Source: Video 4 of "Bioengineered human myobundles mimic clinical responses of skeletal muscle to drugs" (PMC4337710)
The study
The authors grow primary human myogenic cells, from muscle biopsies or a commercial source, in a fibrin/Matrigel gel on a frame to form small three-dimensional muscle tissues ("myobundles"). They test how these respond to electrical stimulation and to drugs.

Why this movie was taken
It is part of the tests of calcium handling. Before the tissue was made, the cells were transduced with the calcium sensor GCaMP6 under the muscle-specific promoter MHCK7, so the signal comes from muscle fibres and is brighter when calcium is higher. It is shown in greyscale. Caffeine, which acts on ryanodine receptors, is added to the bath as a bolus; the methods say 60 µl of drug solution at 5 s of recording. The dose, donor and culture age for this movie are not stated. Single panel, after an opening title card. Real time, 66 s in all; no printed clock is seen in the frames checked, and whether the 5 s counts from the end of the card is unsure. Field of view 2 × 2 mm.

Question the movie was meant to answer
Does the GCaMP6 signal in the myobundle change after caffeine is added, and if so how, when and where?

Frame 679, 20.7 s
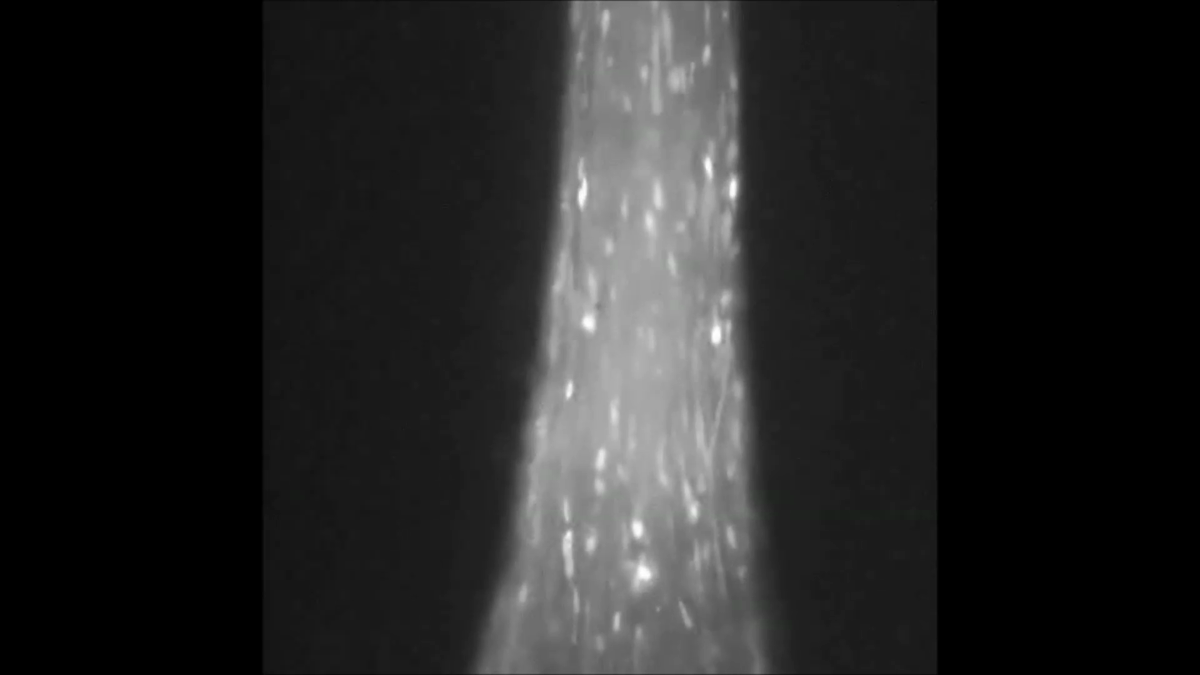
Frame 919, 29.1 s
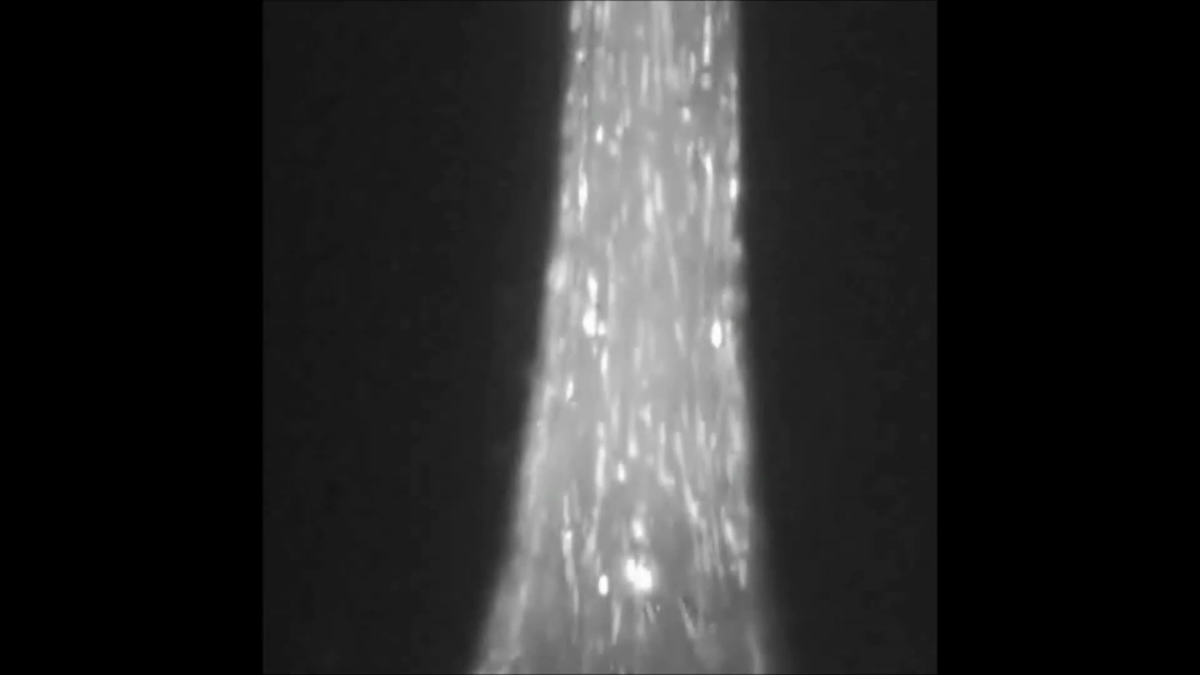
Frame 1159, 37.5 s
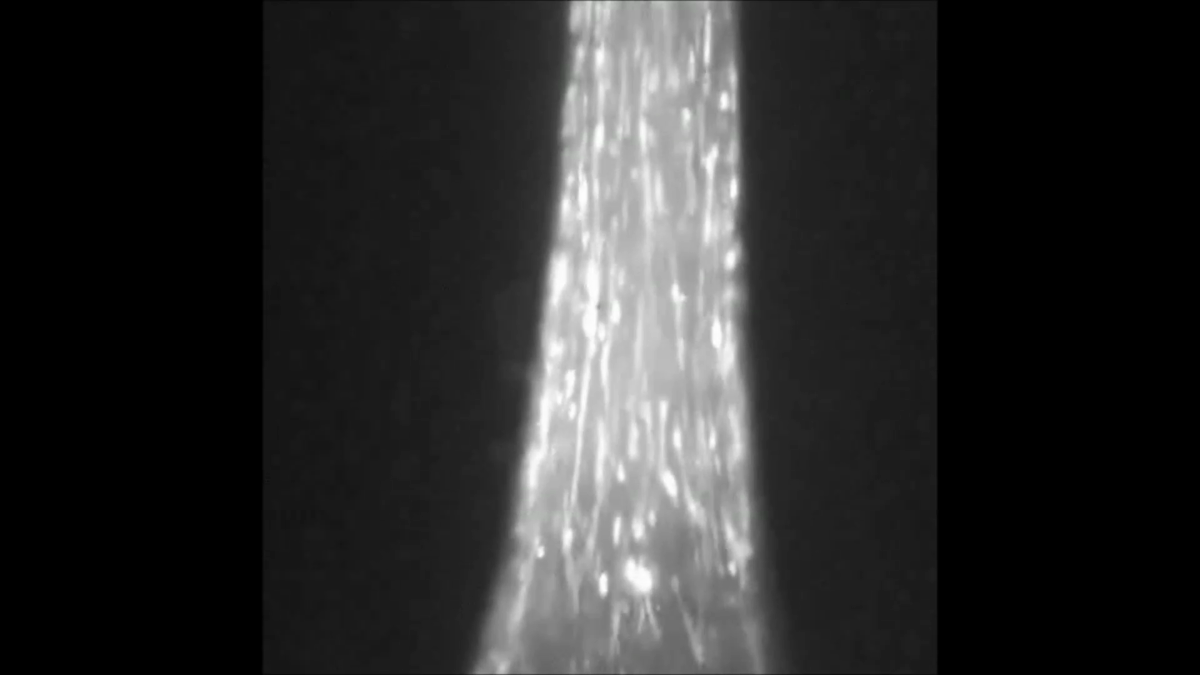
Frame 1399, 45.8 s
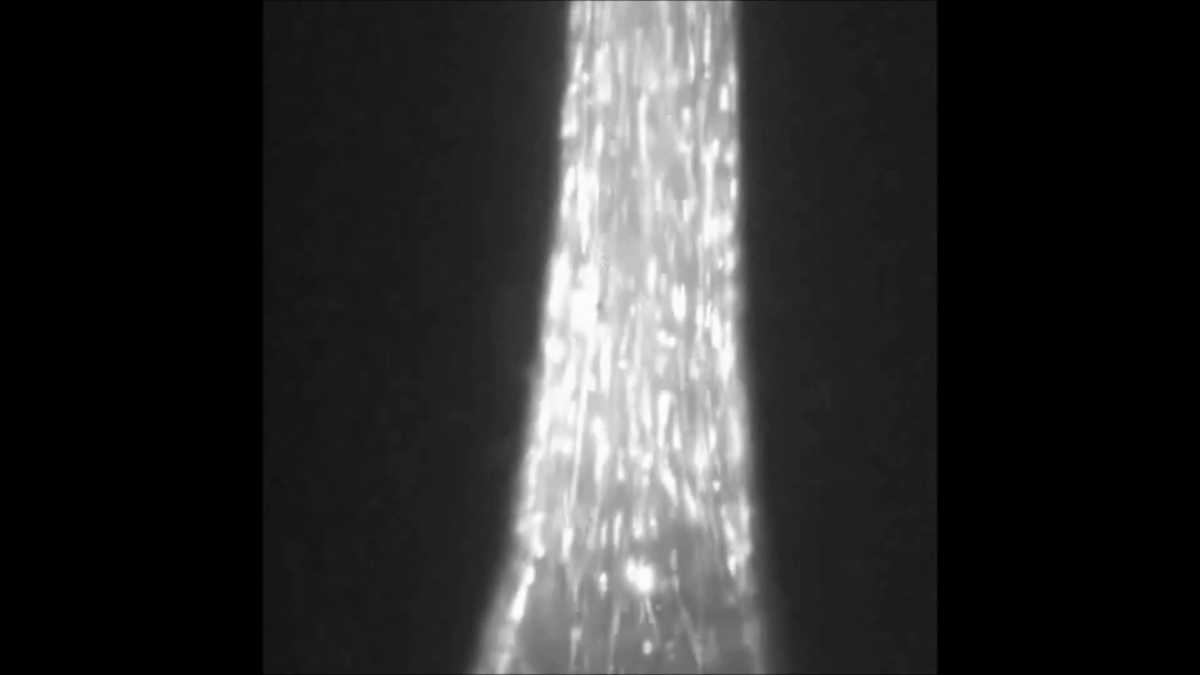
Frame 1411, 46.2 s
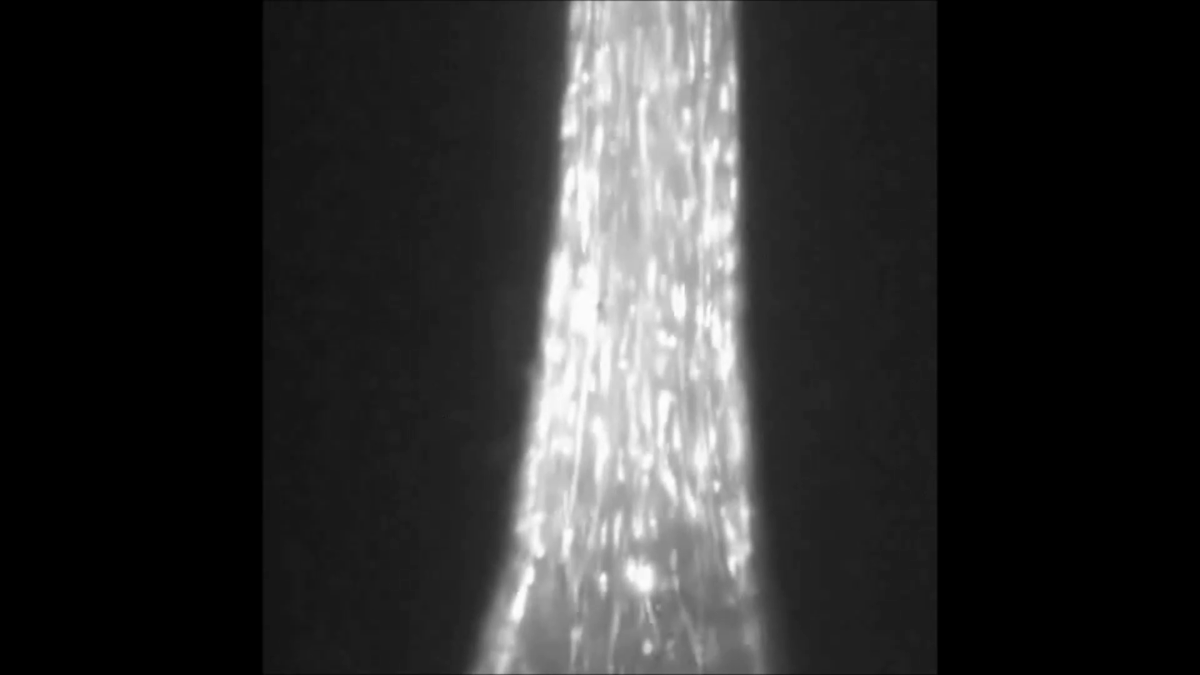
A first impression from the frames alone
A column over a millimetre long switches on within about a second. Seen: the column is absent at 32.0 s and is a bright continuous line at 33.9 s. The earlier frame-by-frame reading put its onset partway along and its filling at 32.3-33.2 s over nearly 1.5 mm. The rest of the tissue takes tens of seconds. Inference: this may be one very long myotube reaching a regenerative threshold. A conducted action potential should fill it within one frame, and ordinary caffeine-style calcium waves, usually around 100 µm/s, would need several seconds from one origin. The apparent speed lies between the two, so multiple initiation sites, depolarisation-triggered release or encoding stagger are all possible.

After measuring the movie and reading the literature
One muscle-fibre line lights up suddenly under caffeine
In one movie of lab-grown human muscle given caffeine, a thin line about 1.5 mm long lit up within roughly half a second and stayed lit, while most signal around it brightened slowly; whether it is one fibre or two in line, and what drove it, cannot be told.

The tests that would settle mechanism (voltage imaging, tetrodotoxin, uncompressed fast frames) cannot be run on this file, and one test I could run came out against my first reading: dots that brighten beforehand are no commoner on this line (12 of 43 positions) than on six parallel lines (3 to 15 of 43). A hot-spot trigger is therefore not supported.

What is seen is firm. Most of the visible caffeine response is slow; one measured dot grew at around 18 um/s. One line, about 20 um wide and 1.47 mm long, instead lights up in about half a second and stays lit. It is 1 line of this length in 1 caffeine movie. It is not the only abrupt event: of five regions with flank-corrected rises above 22 grey levels, four lie on this line and one is a shorter event at the left edge near frame 1075. Late frames are too saturated to search well.

The visible order is a short piece at y~425-475, then the lower part, then the upper part, with 25%-rise medians of frame 1018-1020 below and 1027 above. But the file updates strongly only every 10.6 frames, neither part has a resolved gradient, and the lag between parts is one update. An early dot lies on the upper part too. So the nominal 2-4 mm/s is soft, and a near-simultaneous fill drawn in steps by the encoder remains open. The first reader's claim that the speed lies between an action potential and a calcium wave cannot be established. The event itself is not a global refresh.

One fibre or two is also unknown. Each part is 0.6-0.7 mm, near the reported mean fibre length, and they meet at a pair already too bright to measure; yet some labelled fibres look about 1 mm long.

A single ordinary twitch is unlikely, since electrically evoked twitches in Video 3 fall back within half a second. I favour an abrupt, sustained, fibre-limited calcium rise (about 55%, inference), carrier untested.

The paper's only caffeine figure plots whole-bundle ramps, and the passages read mention no single-fibre onset. The nearest opened work shows whole-cell calcium within 25 ms of local depolarisation in mouse myotubes. What is left as new is one example of an abrupt line-long rise during a caffeine ramp in human engineered muscle.

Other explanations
1) Encoder stagger of a near-simultaneous fill: ~45% as the source of the apparent travel. For: 0.35-s updates, no gradient within parts, the second event fills in one update. Against: equal-contrast parts differ by ~8 frames, which is only one update. It removes the intermediate speed, not the abrupt switch.
2) Two fibres in line: ~50% (overlaps with the main explanation). For: each part ~0.6-0.7 mm, near the reported mean (524 +/- 70; axis in um), different brightness, lag, untestable join. Against: nearly collinear and nearly simultaneous; by eye some labelled fibres reach about 1 mm.
3) Unrelated cells that happen to line up: ~15%. For: chosen as the most striking of many neighbours, and a second abrupt event occurs ~50 frames later. Against: a 20-um-wide line over 1.4 mm in under 1 s.
4) Focus or movement: ~3%, flank steps small.
5) Global refresh or splice: ~2%, tissue control; several weak 'long' events elsewhere probably are refreshes.
6) Saturation: affects the mid pair and late frames.

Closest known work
Nearest opened: PMC5593883 (passages): in C2C12 myotubes local optogenetic depolarisation raises calcium in the whole cell in under 25 ms, while locally uncaged calcium stays within ~20 um. Same: abrupt whole-cell calcium rise. Differs: mouse 2D cells, light, no caffeine. Left as new: only that one such abrupt, sustained, line-long rise appears during a caffeine ramp in human engineered muscle. PMC2571965 (passages): caffeine sensitivity varies along skinned rat fibres; no fast millimetre fill in those passages. PMC5760720 (passages): stem-cell-derived bundles with electrical and acetylcholine transients. PMC10671487, PMC4141859, PMC11336985, PMC8100136: abstract openings only; no single-fibre spread mentioned there. My searches cover only open titles and abstracts.

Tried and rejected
Hot-spot trigger: tested against six parallel lines, not supported. Single starting spot: weakened by an early dot on the upper part. Wavefront inside each part: not resolved. Contrast-dependent encoder reveal: lag remains but equals one update, so not rejected. Global refresh: rejected. First event search gave 14 candidates, mostly weak or refresh-like; flank-corrected search leaves this line and one shorter event. Continuity across the bright pair: not measurable. Spot tracking failed at y~190 (returned 0) and was contaminated at x~549. Video 5 line: too blocky.

